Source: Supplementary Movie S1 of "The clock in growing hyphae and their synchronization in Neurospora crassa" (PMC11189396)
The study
The authors grow N. crassa from an agar plug into a microfluidic chip with many narrow serpentine channels (about 16 µm wide), supplied with 0.1% glucose medium. They follow hyphae by time-lapse fluorescence to study the circadian clock, and measure nuclear movement to set up a mathematical model of a growing hypha. Hyphae are syncytial: many nuclei share one cytoplasm.

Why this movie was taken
It is the nuclear-tracking recording at the hyphal tip. The strain expresses histone H1 fused to GFP (written N2218-3 in the methods, N2281-3 in the movie legend), so green spots report nuclei; walls and cytoplasm are not labelled. Single panel, one fluorescence channel, showing part of a serpentine channel with its U-turns. One image every 5 s for 10 min; printed clock 0 to 600 s. Scale bar 50 µm. The tip is not marked in the frames.

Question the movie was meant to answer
How do nuclei move within hyphae in the channel, in what direction and at what speed, and how many hyphae occupy it?

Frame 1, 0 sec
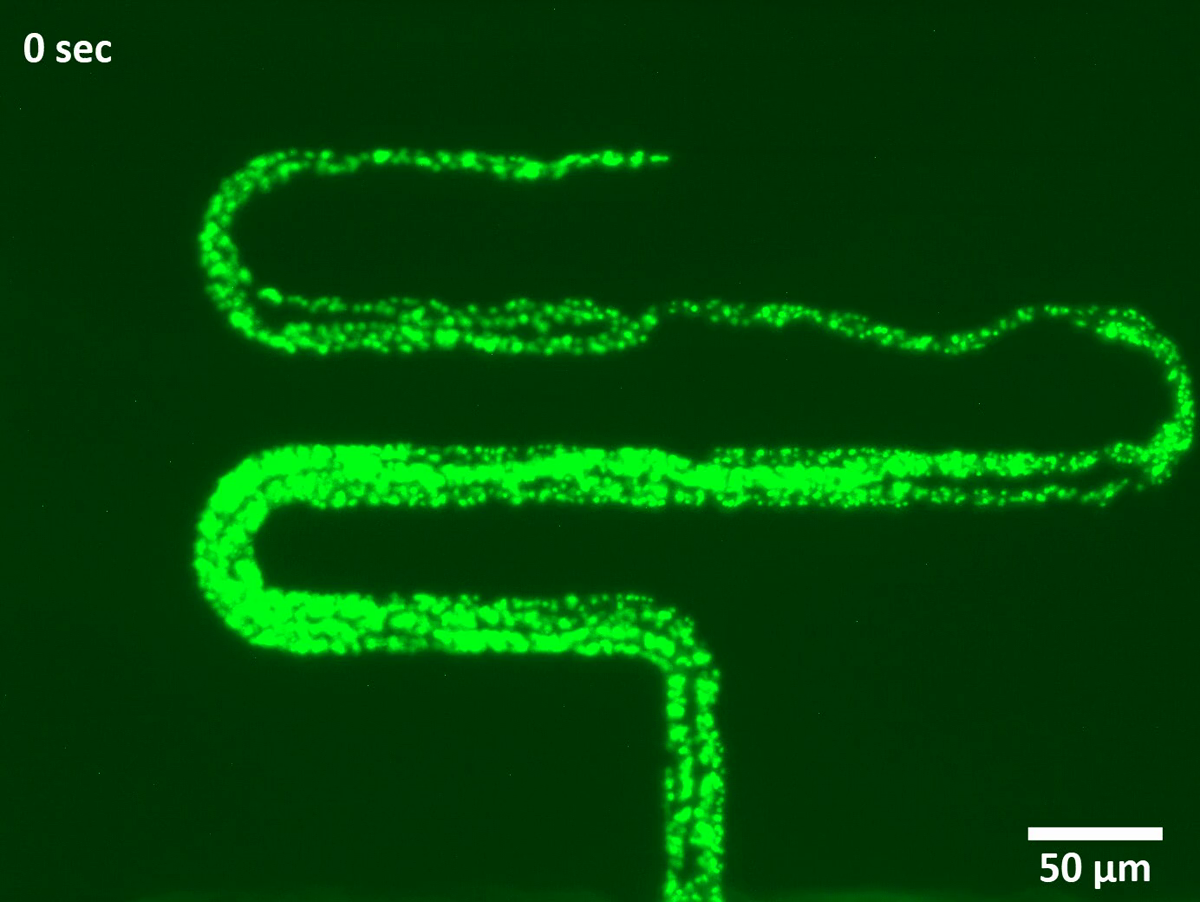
Each Neurospora hypha is a walled tube that extends at its tip, with many nuclei sharing one cytoplasm. In other work on this fungus, turgor-driven bulk flow through septal pores carries nuclei toward the growing tips, while microtubule motors adjust their positions. Here histone H1-GFP marks chromatin, so the walls, septa and tip itself have to be inferred from where nuclei lie. The experiment will ask whether the nuclei keep pace with the tip, and how many hyphae share the channel.

At the start, the colony seems to have a thin advancing front and a crowded older part. The leading nuclei narrow almost to single file in the uppermost run, and the apex probably lies just ahead of them, since Neurospora tips usually exclude nuclei. Behind them, one slender strand weaves between the channel walls, as expected for a hypha narrower than its channel. It splits into two strands before the next bend, probably by branching. Further back, nuclei pack the channel in several parallel, overlapping bands, suggesting several hyphae or branches side by side; two rows are separable in the straight entry segment. Saturated, overlapping signal prevents a reliable count there. Growth toward the sparse end is likely, but one frame cannot show direction or speed.

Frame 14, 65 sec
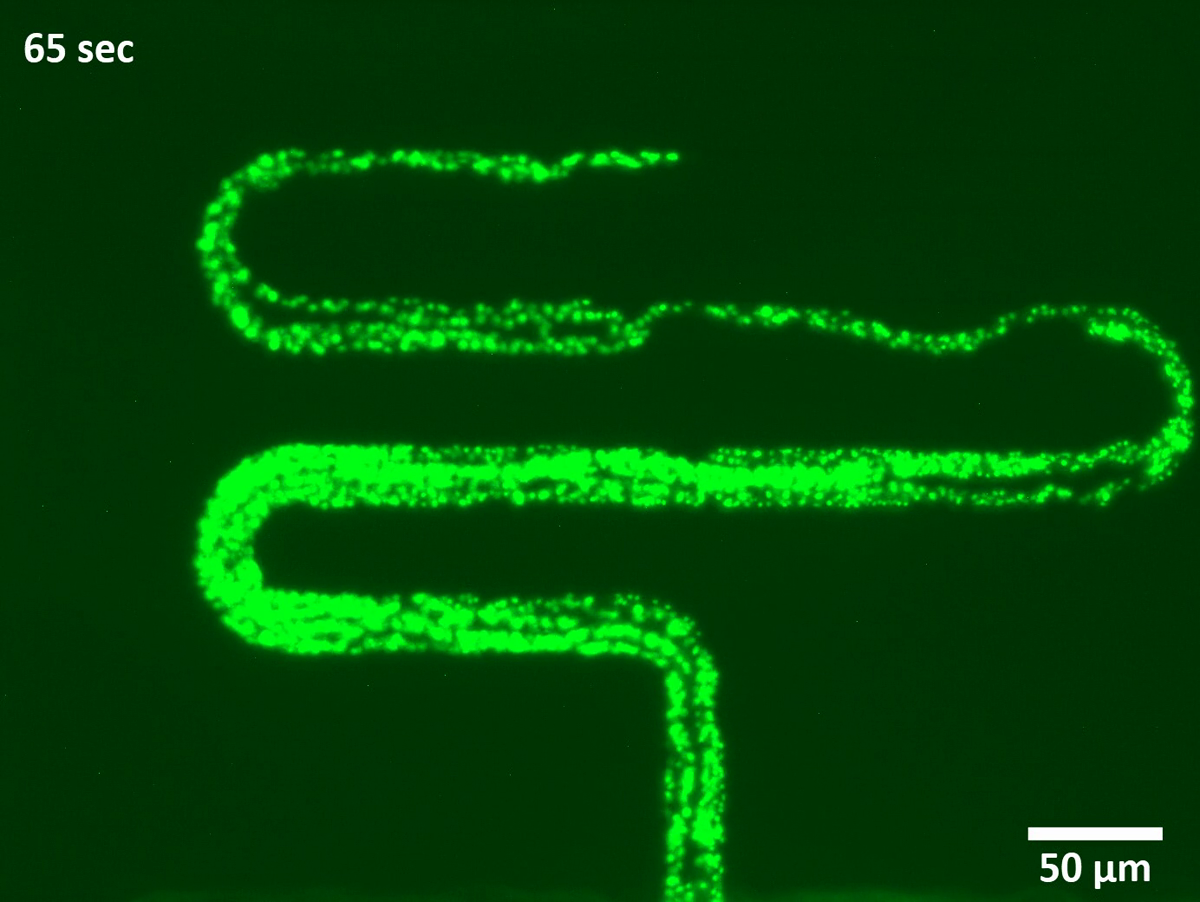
The foremost nuclei are being carried forward, which supports growth toward the sparse end. Over 65 s the leading nucleus moves about 4 µm further along the uppermost run, near 3.5 µm/min, by small advances with a pause between. A wider cluster about 50 µm behind it shifts forward by a similar small distance, as expected if the nuclei keep pace with an extending apex. The unlabelled apex itself still can't be measured.

Further back, one hypha acts as the supply line. Nuclei in the slender connecting hypha stream tipward at roughly 9 µm/min, about twice the front's pace, and continue through the outer of the paired strands. The inner strand's nuclei only jostle in place, so the two strands do not share the flow, although they look equally well filled. One-way movement inside tubes of fixed course fits bulk flow, but histone signal cannot exclude motors. In the crowded trunk, too, one file in each run streams tipward while files beside it barely move, so probably only some of the hyphae there supply this tip.

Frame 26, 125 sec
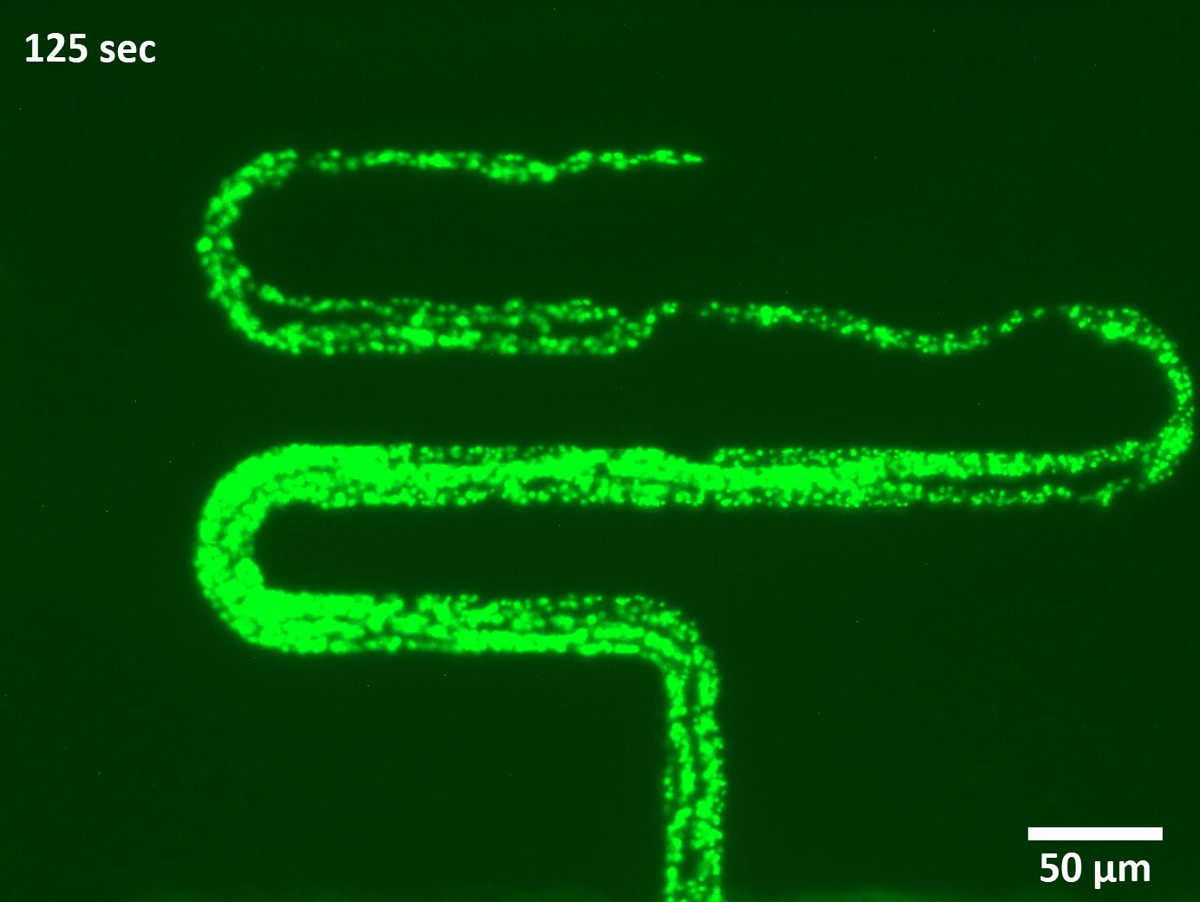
The leading nuclei are advancing faster and unevenly: the foremost nucleus gains about 9 µm in 60 s, roughly double its earlier rate, with little progress in the first 20 s and most of the gain after that. Nuclei stay close behind it in single file, so the apical compartment is still being supplied as it probably extends. A pulse in apical growth or a nucleus slipping forward relative to the unlabelled apex could each explain the change in pace.

The wider place about 50 µm back keeps its position while nuclei file through it at about 5 µm/min, slower than in the narrower tube before it. It therefore more likely marks a bend or wider stretch of hypha than a group keeping pace with the tip, and slower flow where a tube widens would explain the crowding.

In the outer of the paired strands nuclei keep streaming tipward, whereas those in the inner strand stay near their places. A dense group at the inside of the trunk's bend also stays put, perhaps outside the moving stream.

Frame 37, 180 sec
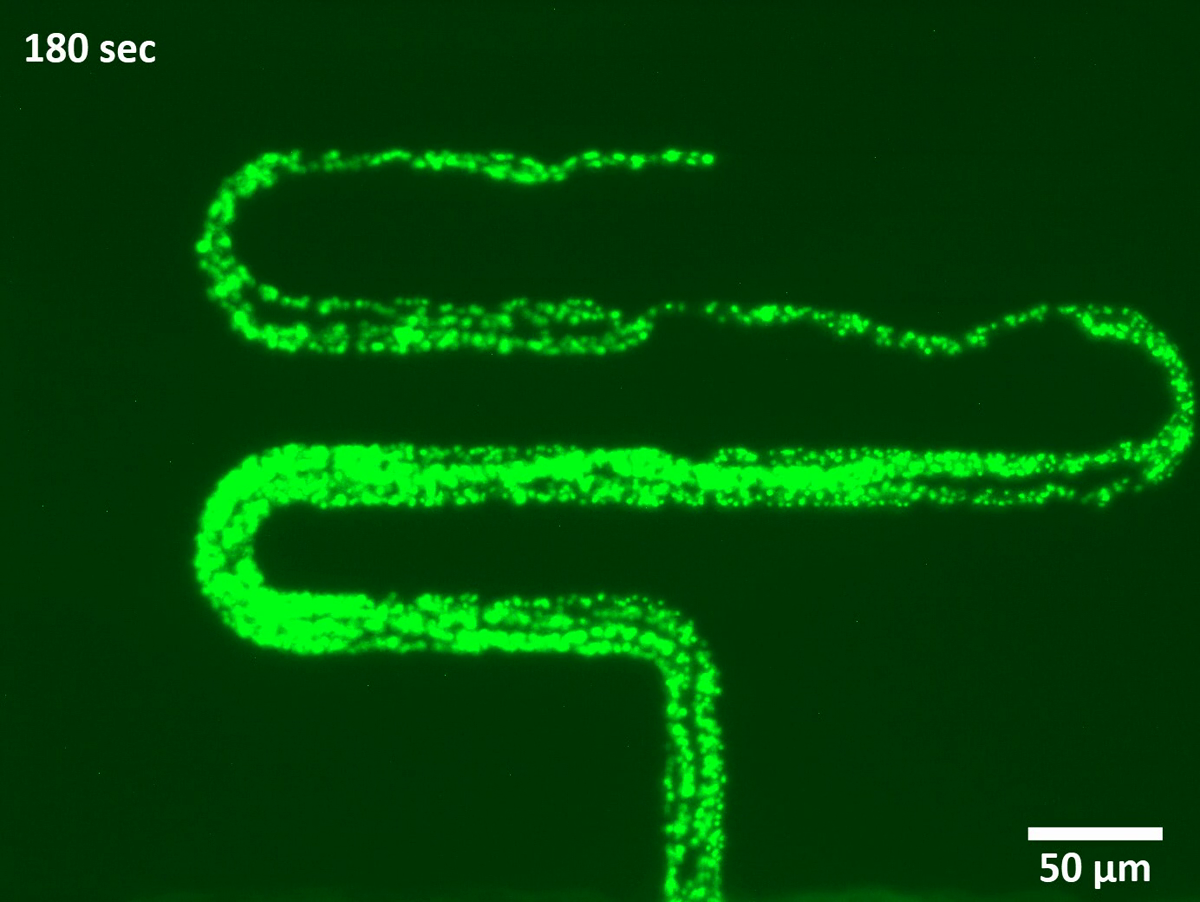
The hypha keeps feeding nuclei toward its front, but the leading ones have slowed: the foremost nucleus gains only about 4 to 5 µm in 55 s, near 5 µm/min. The faster advance in the previous minute therefore looks like a transient pulse, though without a labelled apex I can't tell whether growth itself pulsed. The leading nuclei still run in single file and now sit more clearly apart.

In the outer strand, a bright clump of nuclei drifts about 6 µm tipward and gathers into one dense mass, at a speed similar to the leading nucleus. Smaller nuclei stream the same way around it, so shared cytoplasmic flow is a likely carrier, with the clump perhaps slowed by crowding or by contact with the wall. One-way motion alone cannot rule out motor transport.

The wider stretch near the front again stays in place. In the trunk, most dense zones barely shift, but a single file in the run leading to the bend still streams tipward, at about 15 µm/min; overlap prevents a hyphal count.

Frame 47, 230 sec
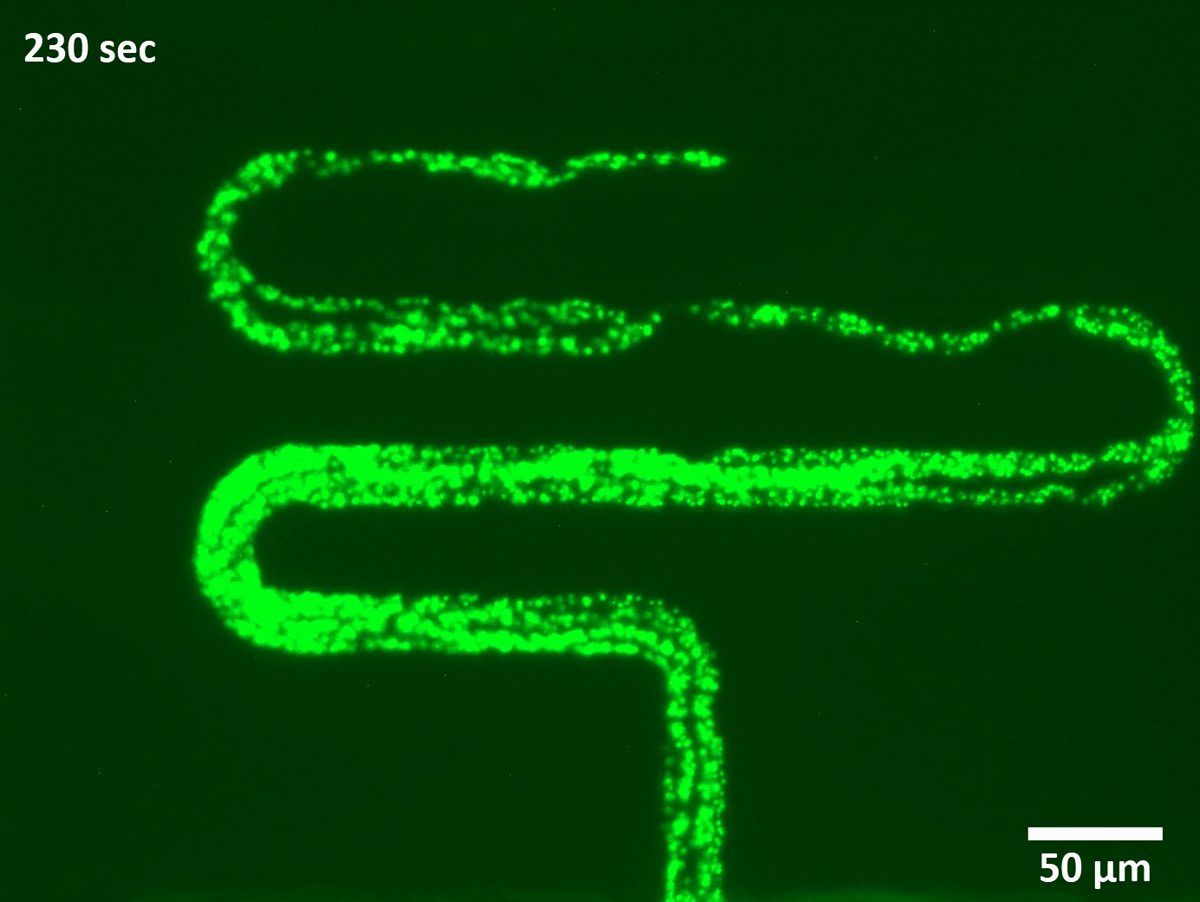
The nuclei at the front keep advancing: the foremost one gains about 4 to 5 µm in 50 s, near 5 µm/min, though it pauses over the last 10 s. Just behind them, at the wider stretch, nuclei part into two rows around a nucleus-poor space, perhaps a vacuole, in a section of tube that shifts by only about 1 µm.

At the split further back, the last nuclei in the end of the slender hypha move forward into the junction, leaving a stretch of about 10 µm almost without nuclei behind them. The next nucleus upstream waits at the edge of the gap from about 220 s. Here the lane of nuclei is only about 2 to 3 µm wide, against 5 to 6 µm further back. A narrow neck, where nuclei pass one at a time, could space out the supply; a septal pore is equally possible, and neither wall nor septum is labelled.

The bright clump in the outer strand has nearly stopped while nuclei around it keep moving tipward, so it may be loosely held or lie in slow cytoplasm near the wall. In the trunk, one file keeps streaming and the rest reshuffles locally.

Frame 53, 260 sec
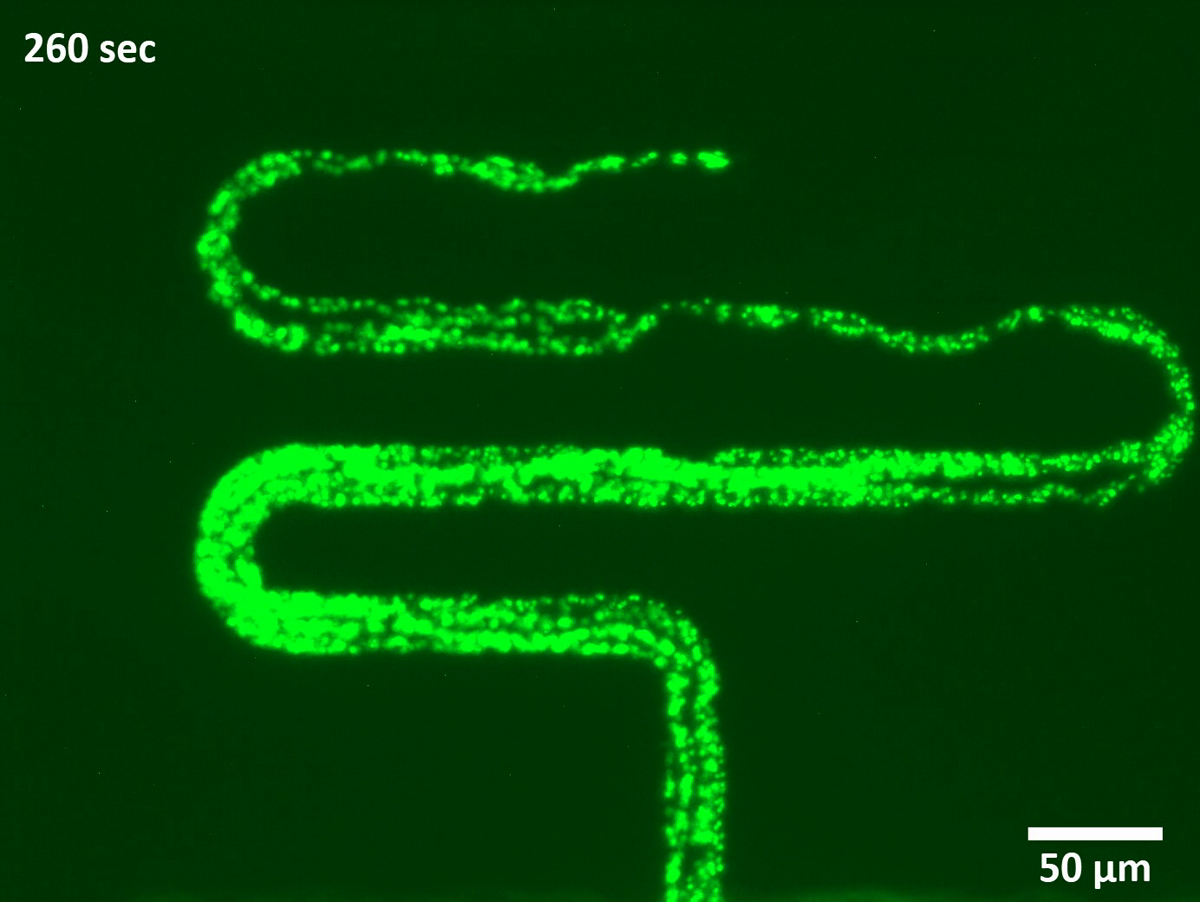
The slender hypha resupplies the junction, and here a single nucleus can be followed. From 230 to 245 s it crosses about 9 µm of the almost empty stretch toward the tip, at about 0.6 µm/s, then slows abruptly as it reaches the junction. Others follow, leaving a loose chain across the split by 260 s. The tube is therefore open, and nuclei are supplied from behind in a stop-and-go fashion. A nucleus speeding up where the tube is narrowest and slowing where it widens is what flow would produce, though a motor run could look alike.

The front advances far more slowly, with the foremost nucleus gaining about 1.5 µm in 30 s, near 3 µm/min. Local nuclear speed and advance of the front are thus separate quantities here.

At the wider stretch behind the front, the hypha itself now moves, shifting about 2 µm sideways in the channel and broadening. Around the bend, nuclei encircle small dark, rounded spaces, clearest in the outer strand; vacuoles could be displacing them, but neither membrane nor cytoplasm is labelled. The bright clump in the outer strand begins to stretch along its tube.

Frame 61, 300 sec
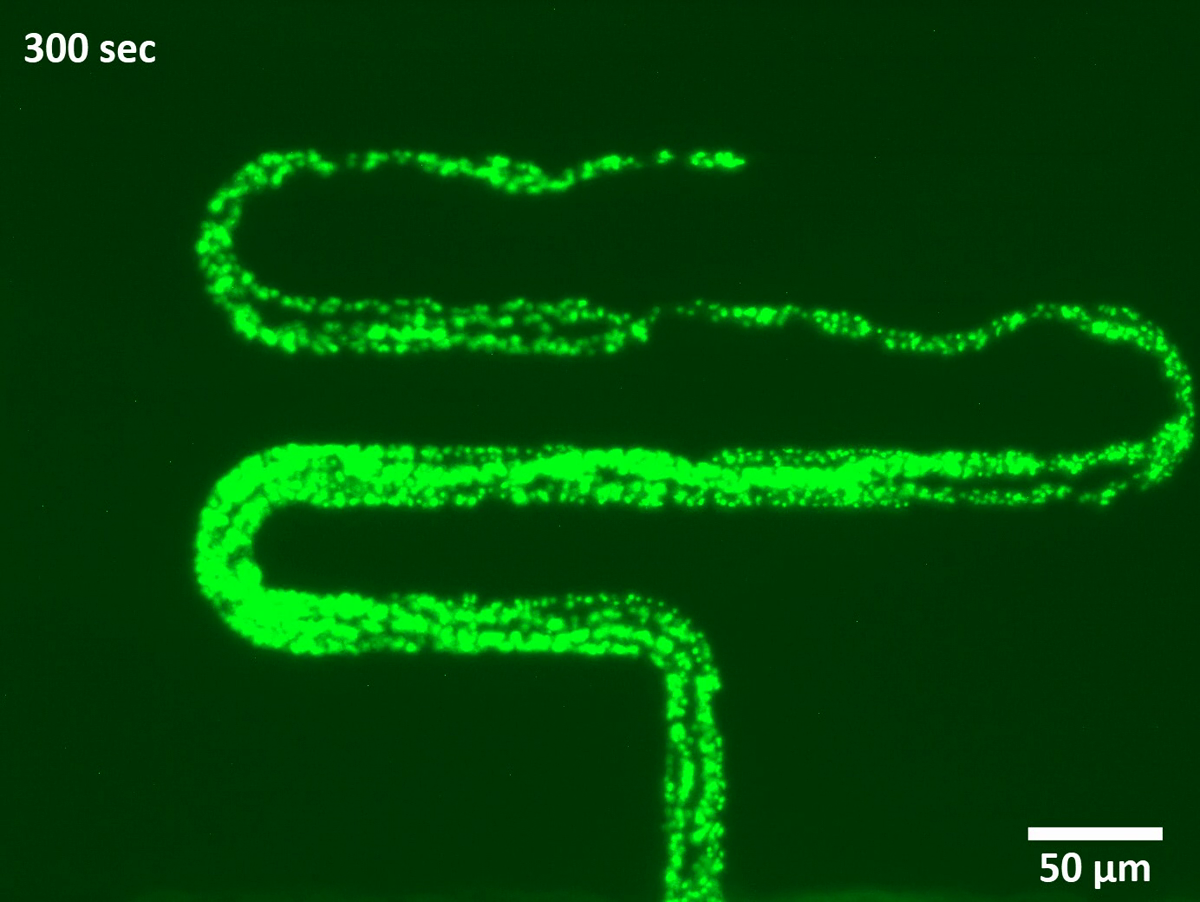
The hypha's front has sped up again: the foremost nucleus gains about 6 µm in 40 s, near 9 µm/min, and does so steadily rather than in one jump. This is about three times the preceding pace, so the earlier fast minute was not a one-off. Nuclear delivery to the front seems to fluctuate over about a minute, either because apical extension does or because nuclei slip forward within the apical cytoplasm. The leading group spreads out as it advances, and a small gap opens in the uppermost run just past the bend, so nuclei there are not moving as one rigid column.

At the split, the refilled chain thins again while nuclei keep leaving it tipward, which supports uneven supply through an open tube.

The dark rounded spaces ringed by nuclei near the bend have become much less distinct. If vacuoles caused them, they moved or changed shape within 40 s; chance regrouping of nuclei is equally possible. The bright clump in the outer strand breaks up: its forward part moves off tipward by about 7 µm, near 10 µm/min, while a smaller bright group remains behind. Whatever held the clump released most of it back into the stream.

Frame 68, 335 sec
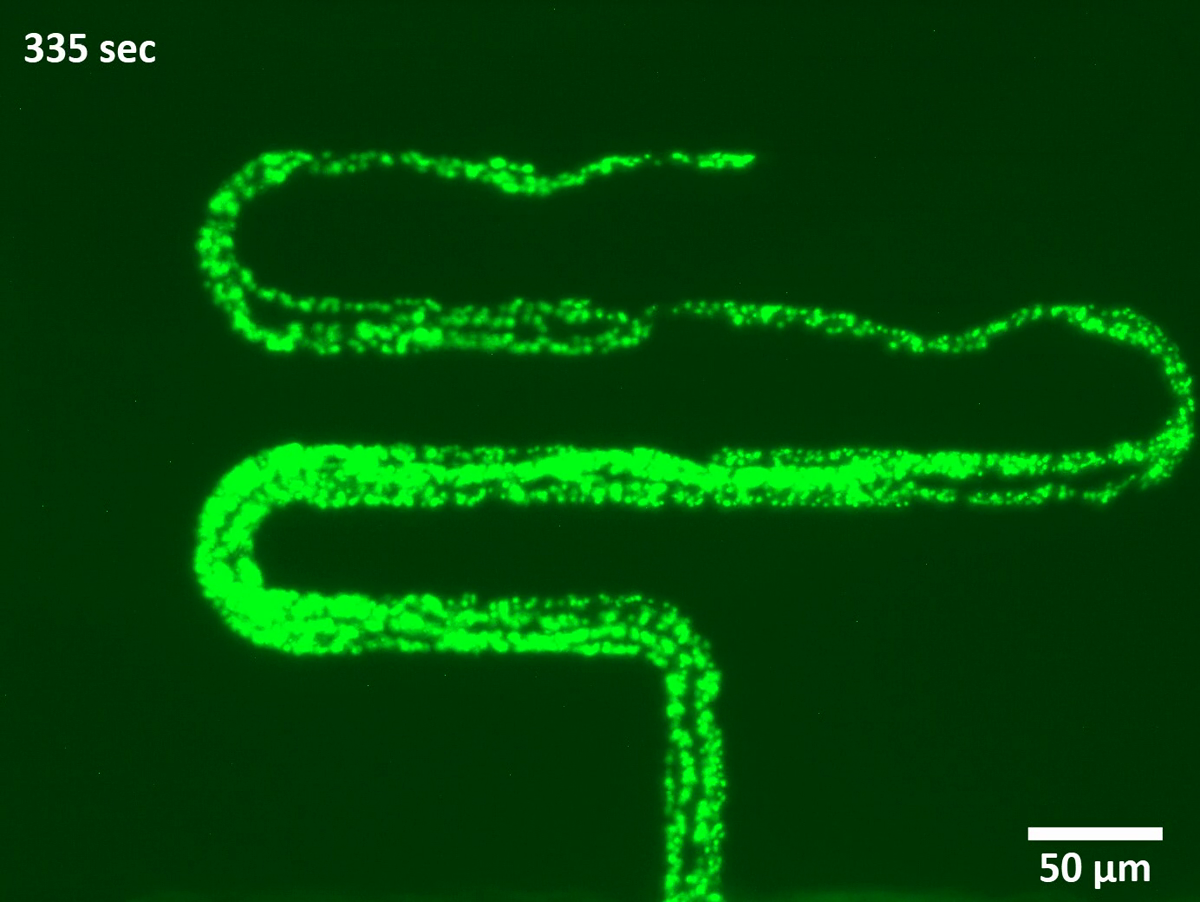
The hypha keeps feeding its front, at a more moderate pace: the foremost nucleus gains about 3 to 4 µm in 35 s, near 6 µm/min. The nuclei behind it draw closer together, and the gap just past the bend fills. That gap was therefore uneven spacing within a continuous supply.

At the split, nuclei pass the junction into the outer strand while the neck behind them stays thinly populated, briefly almost empty, before a fine chain of nuclei spans it again. Patchy delivery has now recurred, so uneven flow or a constriction, perhaps a septal pore, is more likely than a one-off pause. In the outer strand, the forward part of the former clump keeps moving tipward, about 6 µm in 35 s, while a bright remnant stays where it was.

In the entry segment, a central file of nuclei thins but persists beside a fainter one, and a dark seam separates them from a broader lane across the channel. Nuclei in that broader lane stream tipward while the others show little net movement. Such a difference in motion is better evidence than row spacing for at least two separate tubes.

